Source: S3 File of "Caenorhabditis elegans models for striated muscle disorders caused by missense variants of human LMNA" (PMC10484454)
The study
The authors edit the single C. elegans lamin gene, lmn-1, so that it carries amino acid changes matching human LMNA variants, some linked to muscle disease and some of unknown significance, and test the worms in several assays, including swimming.

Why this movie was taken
It is an example from the swimming assay. The animals are L4-stage homozygous lmn-1(R64P) worms, matching human LMNA p.R50P, a variant found in patients with both skeletal and cardiac muscle disease. About 8-10 worms are placed on a plate without food, flooded with M9 buffer and filmed through a light microscope eyepiece with a smartphone at 30 frames per second for 30 s. The video was background-subtracted and binarized, so white shapes on black are silhouettes, not fluorescence. Gray text beside a worm gives its number and, after "b", its body-bend count from the Fiji plugin wrMTrck. Not every white shape is numbered. Single panel; no clock or scale bar is visible in the frames supplied, and the file's playback timing is not certain.

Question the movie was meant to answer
How does each lmn-1(R64P) worm move in liquid, and how do the animals compare with one another?

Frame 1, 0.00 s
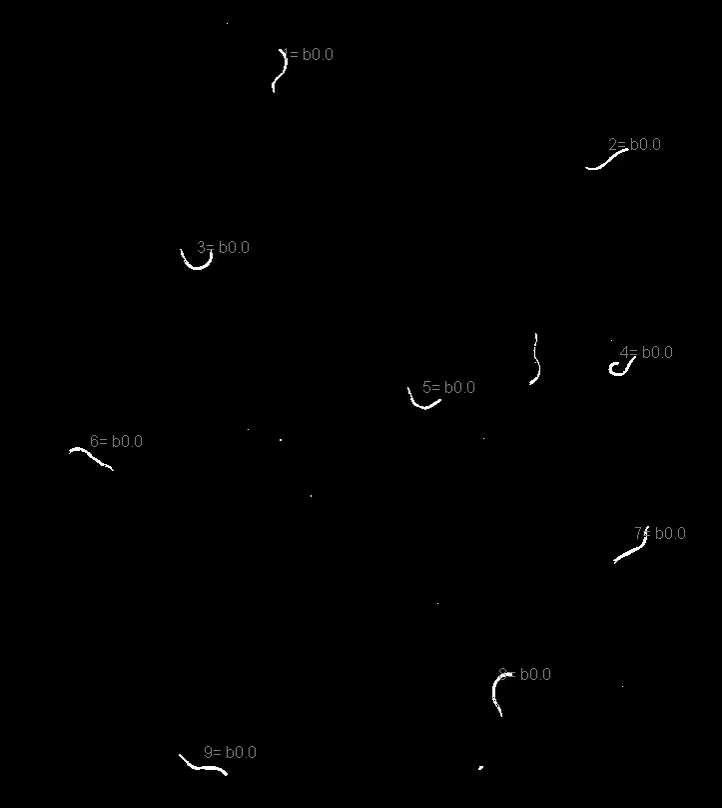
Each worm swims by bending its body dorsally and ventrally with 95 body-wall muscle cells arranged in four lengthwise strips. Cholinergic motor neurons contract the muscle on one side while GABAergic neurons relax the opposite side. In wild-type animals in liquid, this alternation gives C-shaped thrashes at roughly two cycles per second.

The experiment asks whether that cycle survives a change in LMN-1, the worm's only lamin, which forms the meshwork under the nuclear envelope in nearly all cells, including muscle and neurons. R64P probably places a helix-breaking proline early in lamin's coiled-coil rod, which could weaken filament assembly and leave muscle nuclei less able to withstand contraction. A swimming defect alone would not show which tissue is at fault.

At the start, ten worms are caught in different postures, so they are not bending in step. Worms 3, 5 and 8 hold C-shaped bends, 1 and 2 carry S-shaped curves, 6, 7 and 9 are straighter with local bends, and 4 is curled tightly at one end. The mutant muscles can therefore still produce or hold strong curvature, but one posture cannot reveal rhythm. All nine counters read zero, and the tenth worm, a thin silhouette between 4 and 5, is unnumbered.

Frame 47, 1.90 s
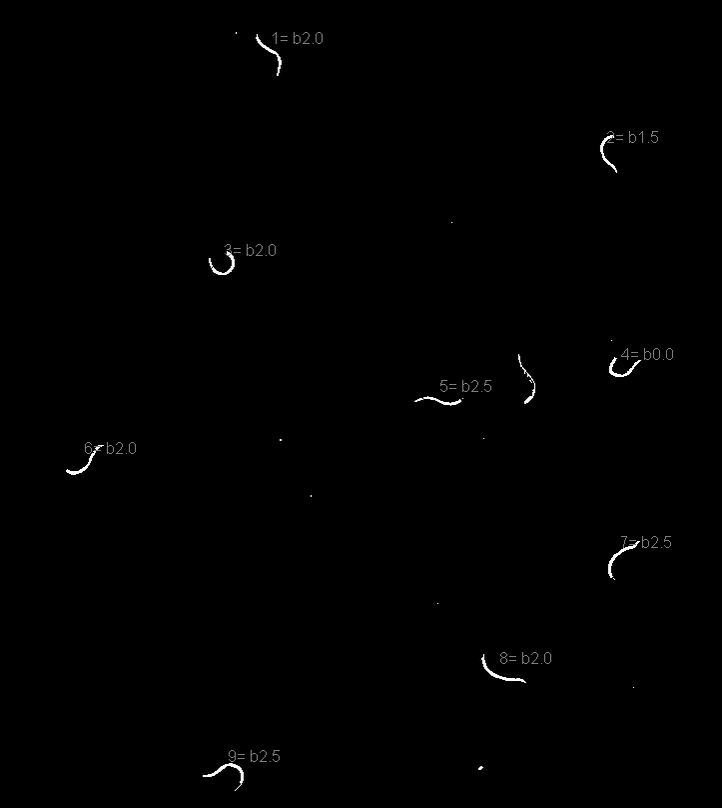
Eight of the nine numbered lmn-1(R64P) worms alternate dorsal and ventral contraction, so their motor circuit can switch sides and their muscle can contract and relax. Their counters reach 1.5 to 2.5, and the unnumbered worm also reverses its curvature. If each half-step marks a swing to the other side, this is roughly 0.8 to 1.3 cycles per second, below the usual wild-type rate, but the interval is short and the playback timing uncertain.

The rhythm differs between animals. Worms 5, 7 and 9 gain most, whereas worm 2 winds into a tight coil and stalls at 1.0 before uncurling. Worm 8 coils briefly but keeps cycling, so deep bending alone need not stop the rhythm.

Worm 4 stays at zero: its curl loosens into a hook without reversing. It is therefore not rigid, but its bent side may be failing to relax, its opposing muscle may be weak, or its motor neurons may not be switching. A normal pause remains possible.

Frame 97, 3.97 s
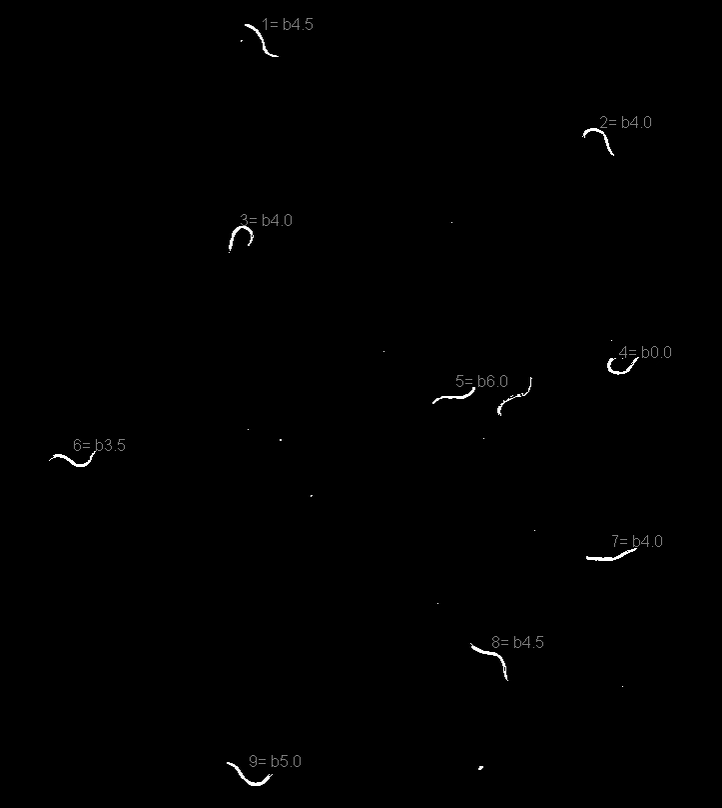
Worm 4 has now held one bent posture for almost four seconds with its count still at zero. Wild-type worms in liquid also interrupt their beating with short motionless poses in a bent posture, and hold a sharp bend in longer rests (PMC7478975), so a normal rest, a damaged animal and a failure to switch sides all remain possible. The other eight numbered worms keep alternating dorsal and ventral contraction, so working and stalled swimming occur side by side in animals with the same R64P lamin.

Worm 5 adds 3.5 bends, about 1.7 per second, using shallow waves; worms 1, 2, 8 and 9 add 2.5, worm 3 adds 2.0, and worms 6 and 7 only 1.5. Worm 6 tightens into a U and gains nothing for about 0.7 s before releasing, whereas worm 2 now cycles steadily after its earlier coil. Stalls are therefore reversible, suggesting delayed side-switching or slow relaxation rather than permanently failed muscle. Worm 7 drops from the fastest group to the slowest, so rhythm varies within as well as between animals.

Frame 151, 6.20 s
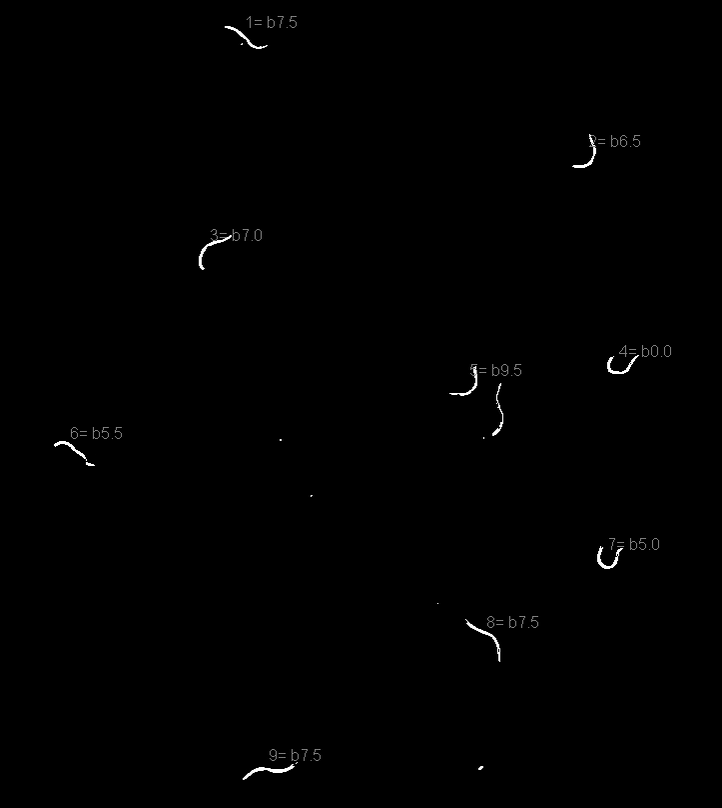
Worm 7 shows that a stalled count need not mean frozen muscle. Its counter stays at 5.0 for the last 1.1 s, yet its arch becomes an S as the opposite bend builds at one end, then a U curved the other way. Muscle on the two sides can still exchange roles, but this reversal takes about 1.3 s at mid-body. Slow switching by motor neurons, slow spread of activity along the body or lingering contraction could each explain it.

Worms 3 and 8 instead swap sides about every 0.35 to 0.4 s, each adding 3.0 bends, about 1.3 per second, as does worm 1. Worm 5 still leads with 3.5, its waves as shallow as before, so its quicker rhythm goes with smaller bends. Worms 2 and 9 add 2.5, worm 6 adds 2.0 with another brief hold, and worm 7 only 1.0.

Worm 4 keeps its hook at zero for 6.2 s, with no recovery like worm 7's.

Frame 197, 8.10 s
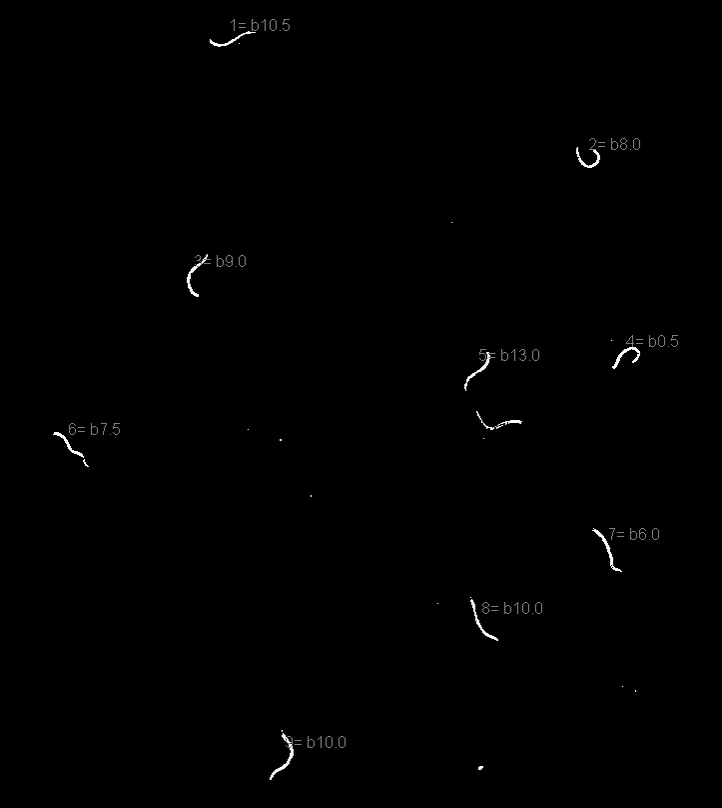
Worm 4 finally reverses, so the earlier suggestion that it was dying or unable to recover now looks less likely. Its hook opens into an S as an opposite bend grows at one end, while the old bend shifts toward the other end and flattens. The count becomes 0.5 by 7.15 s, and the new bend keeps deepening to 8.10 s. Its opposing muscle can therefore contract, and its motor circuit can pass a bend along the body, but very slowly: worm 5 changes sides about every 0.33 s. Weak or delayed motor drive, or slow muscle relaxation, could each explain this.

Worm 2 coils tightly again, holding 7.0 for about a second before uncurling, so its deep-bend stalls recur. Worm 7 also lingers in a U before straightening, and gains only 1.0. Worm 5's counter adds 3.5, although its body changes sides only five times, about 1.3 cycles per second; worm 1 adds 3.0, worms 8 and 9 2.5, and worms 3 and 6 2.0. Animals sharing this lamin change now span a graded range from near-stalled to steady swimming.

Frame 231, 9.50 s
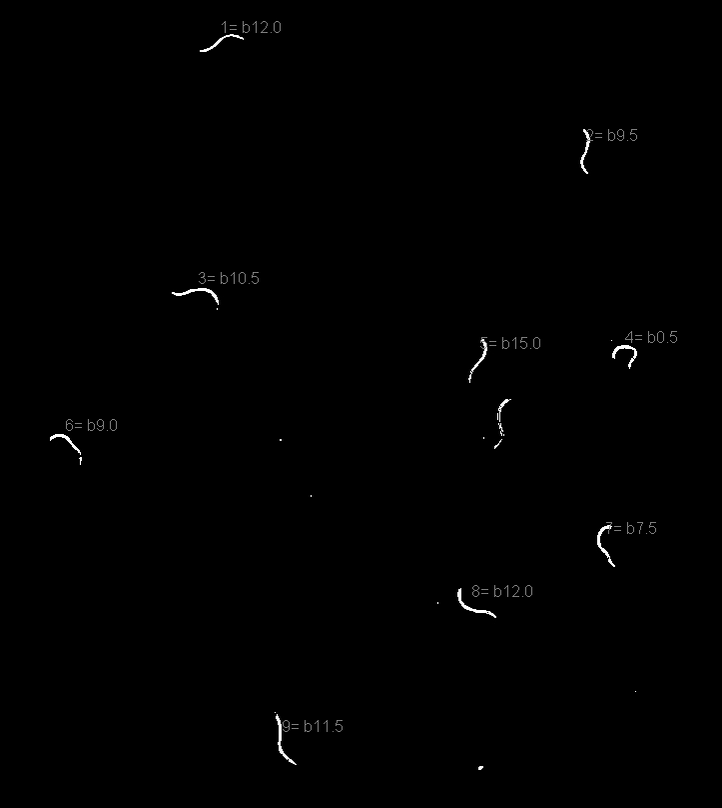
Worm 4's muscle keeps contracting on the side it switched to, and the new bend slowly spreads toward mid-body. Its hook, sharpest at one end at 8.10 s, widens into an arch spanning most of the body by 9.50 s, without an opposite bend and with the count still 0.5. The contraction is therefore not locked in place, but worms 5 and 8 add 2.0 bends in the same time, about 1.4 per second.

The other slow swimmers catch up. Worms 2, 6 and 7 each gain 1.5, matching 1, 3 and 9, and worm 2 alternates without coiling, so their stalls are episodic. Worm 7 remains lopsided: it twice forms a deep C toward the same side but only nearly straightens between them, probably reflecting unequal drive or strength on its two sides, though brief opposite bends could be missed. The unnumbered worm winds into a loop and opens within about half a second, showing again that deep bending alone does not prevent quick relaxation.

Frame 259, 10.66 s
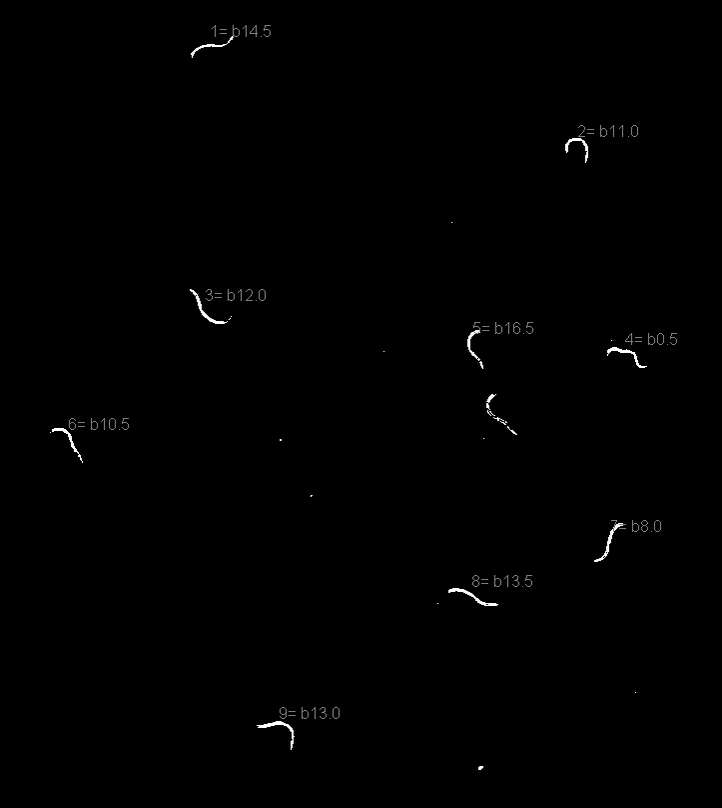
Worm 7 now bends clearly to its other side, so its lopsidedness is not fixed, and the earlier idea of unequal strength weakens. Its familiar C deepens until about 9.9 s, opens through a shallow S, and by 10.45 s becomes a J curved the opposite way. Both sides can contract, but it gains only 0.5 bend, so slow switching or slow relaxation remains the better guess.

Worm 4 is slowly starting another reversal: its arch relaxes into a step shape and a small opposite bend appears at one end by 10.66 s. Its count stays 0.5, but its muscle is clearly still able to relax.

Worm 1's counter jumps by 2.5, but its motor circuit has not sped up: the body goes from one side to the other and back in about 0.75 to 0.8 s, as before, so 1.5 cycles, about 1.3 per second, is the better figure. Worms 2, 3, 5, 6, 8 and 9 each gain 1.5, also about 1.3 per second, although worm 5 changes sides four times, about 1.7 cycles per second.

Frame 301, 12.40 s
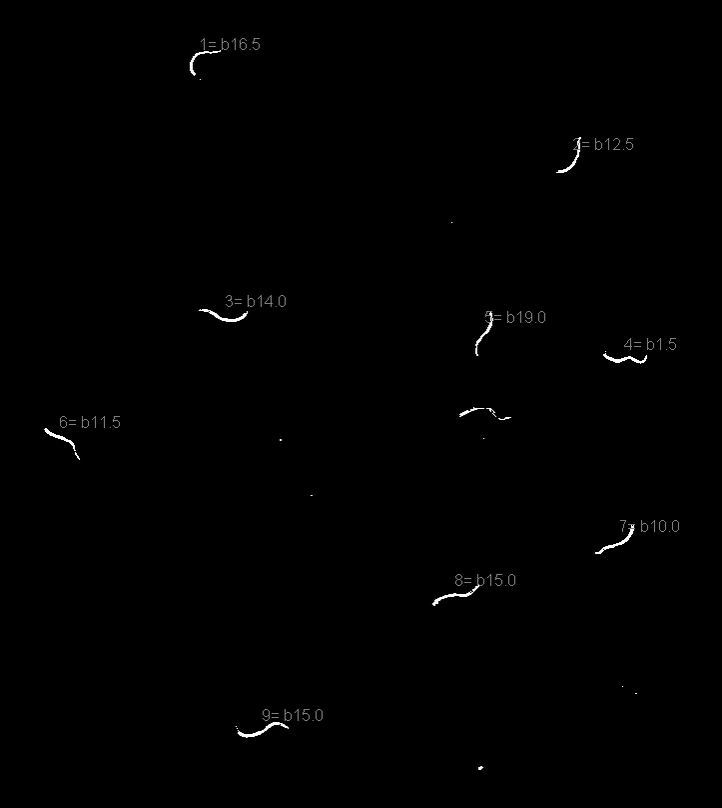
Worm 7 recovers a regular rhythm: it bends clearly to each side in turn and gains 2.0, matching worms 1, 3 and 9 at about 1.1 per second. Its muscle on both sides can therefore relax and contract promptly, which favours intermittent motor drive over permanently slow muscle. Worm 2 supports this: it winds into a near-closed ring, holds it for at least 0.3 s, then opens and curves the other way within another 0.3 s. Its relaxation can be quick once it starts, so the delay probably lies in switching sides.

Worm 4 rises to 1.5, but its body only ripples, ending in a shallow W with several small bends instead of one deep C. This shape is closer to crawling than swimming and may reflect weak or poorly coordinated contraction; small posture changes may inflate its count.

Worm 5 has the highest count gain, 2.5, but it and worm 1 each change sides four times, so the steady swimmers share nearly the same rhythm. Worm 8 gains 1.5, and worm 6 only 1.0.

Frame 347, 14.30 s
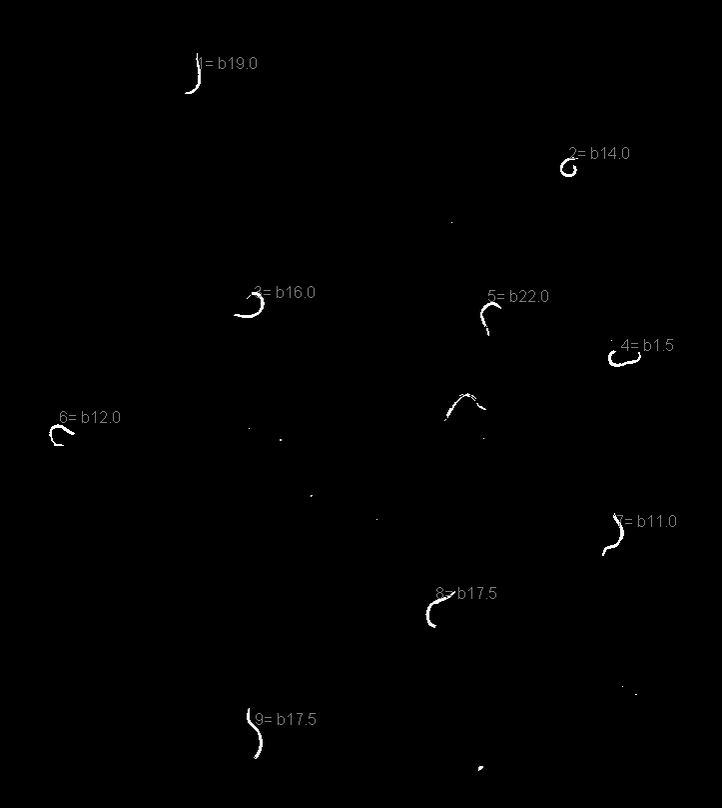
Worm 6 now stalls much as worm 4 did at the start, so this failure is not peculiar to one damaged animal. Contraction tightens one end into a hook by 12.73 s, then deepens into a curl by 13.97 s and begins to open by 14.30 s, always bent to the same side with the count held at 12.0. The muscle keeps shortening while the switch to the other side does not come, which fits delayed side-switching better than weakness, though slow relaxation remains possible.

Worm 4's ripples give way to one strong, persistent hook with no added count. Its muscle can still bend the body sharply, so poor coordination now seems likelier than weak contraction. Worm 7's regular rhythm did not last: it reverses both ways but gains only 1.0. Worm 2 gains 1.5 before coiling again.

Worm 5 still leads with 3.0, about 1.6 per second; worms 1, 8 and 9 add 2.5 and worm 3 adds 2.0, so steady swimmers and episodic stallers persist side by side.

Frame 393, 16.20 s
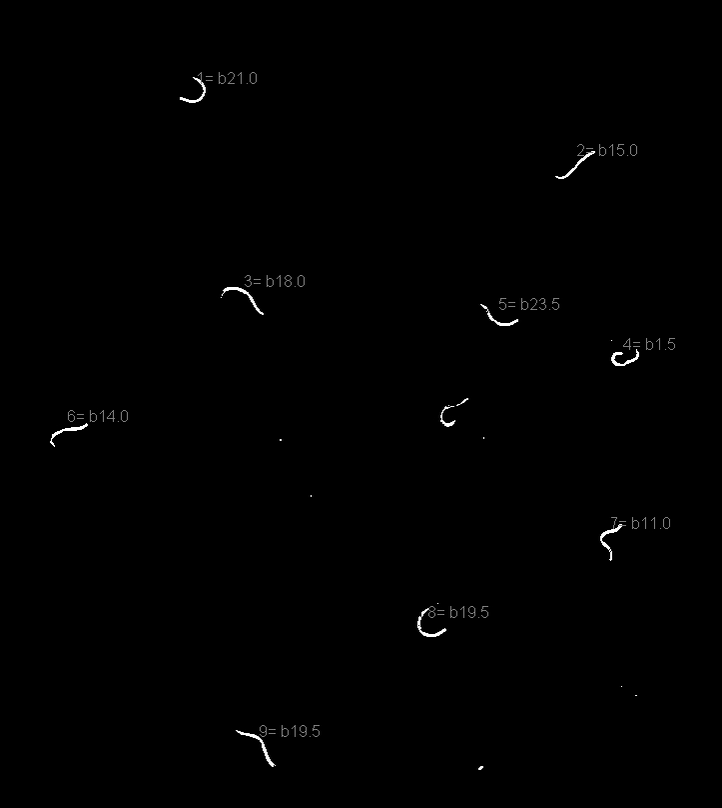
Worm 7's motor circuit is still sending a bend along its body even though its count stays at 11.0. It holds an S until 14.92 s; the bend at one end then deepens and moves into mid-body by 16.20 s. Starting and passing on a bend are therefore slow, but the muscle is not locked, and the counter misses this wave.

Worm 5, usually the fastest, now coils too: its bend tightens into a near-ring at 15.58 s and keeps the same side until at least 15.87 s, reversing by 16.20 s. It gains only 1.5, so stalls reach even a strong swimmer. Worm 3 goes from ring to opposite bend within 0.3 s, so tight contraction can still end promptly.

Worm 6 gains 2.0, but its stall may be only partly over: it uncurls without a clear, deep opposite bend, and a full count in 0.33 s suggests small posture changes inflate the score. Worm 4's hook tightens with no added count. Worms 1, 3, 8 and 9 add 2.0, about 1.1 per second; worm 2, coiling twice, adds 1.0.

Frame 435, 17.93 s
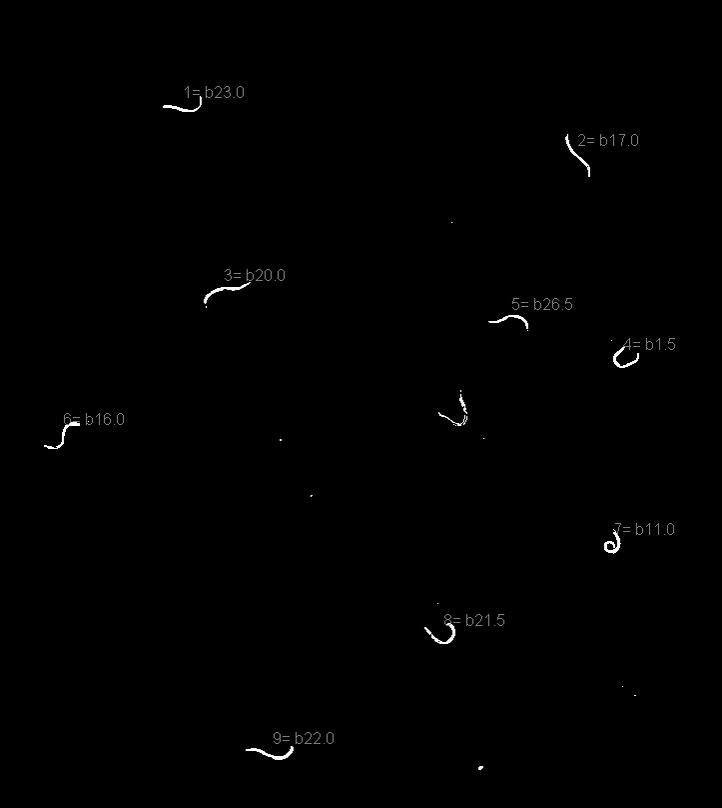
Worm 7's muscle shortens strongly, but the bend does not move off the body. An opposite bend appears at one end by 16.49 s while the older bend shifts toward the other end and flattens, so the circuit does switch sides locally. The new bend then closes from hook to ring by about 17.4 s and winds into a spiral by 17.93 s, drawing in more of the body while its leading end stays curled, and the count stays at 11.0. Prolonged motor drive, weak inhibition or slow relaxation could explain this. By contrast, the unnumbered worm opens a similar coil within about 0.3 s.

Worm 6 confirms that the counter can mislead: it gains 2.0 by 17.07 s while its arch barely changes, then gains nothing as a clear opposite bend grows at one end. Its circuit is therefore switching sides only now, and so far only at that end.

Worm 4's curl loosens slightly but stays on the same side, a slow partial relaxation. Worm 5 recovers from its coil and changes sides about five times, about 1.4 cycles per second, although its counter adds 3.0; worm 9 adds 2.5, and worms 1, 2, 3 and 8 add 2.0.

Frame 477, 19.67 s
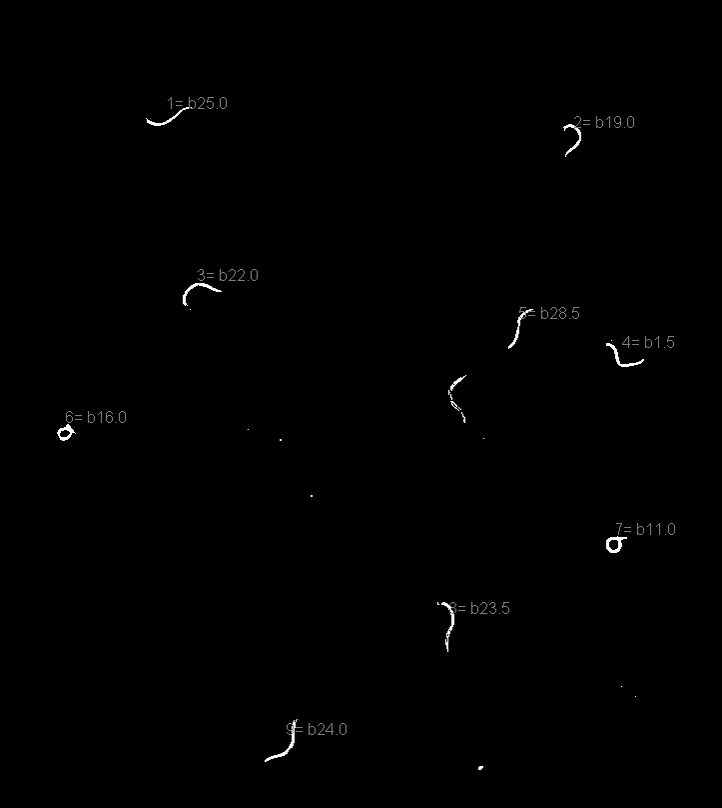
Worm 6's motor circuit does switch sides, but the new bend grows into a coil instead of passing promptly off the body. Its S gives way to a hook as the opposite bend grows, then to a closed ring by about 18.7 s, which it still holds at 19.67 s with the count at 16.0. Worm 7 remains coiled after another 1.7 s, loosening from spiral to ring. Neither coil is quite frozen: the trailing end is drawn in while the end that bent first starts to project past the crossing, so in both the bend is probably still creeping along the body. Slow spread of motor drive, prolonged excitation, weak inhibition or slow relaxation could explain this. The counter may read poorly on a closed ring, but the sustained postures confirm both stalls.

Worms 1 and 5 and the unnumbered worm also curl tightly, yet open within about 0.3 s.

Worm 4's bent side relaxes until a small opposite bend appears at one end by 19.09 s; it then barely changes. Worms 1, 2, 3, 5, 8 and 9 each add 2.0, about 1.1 per second, so the gap between cycling and stalled animals is now unusually sharp.

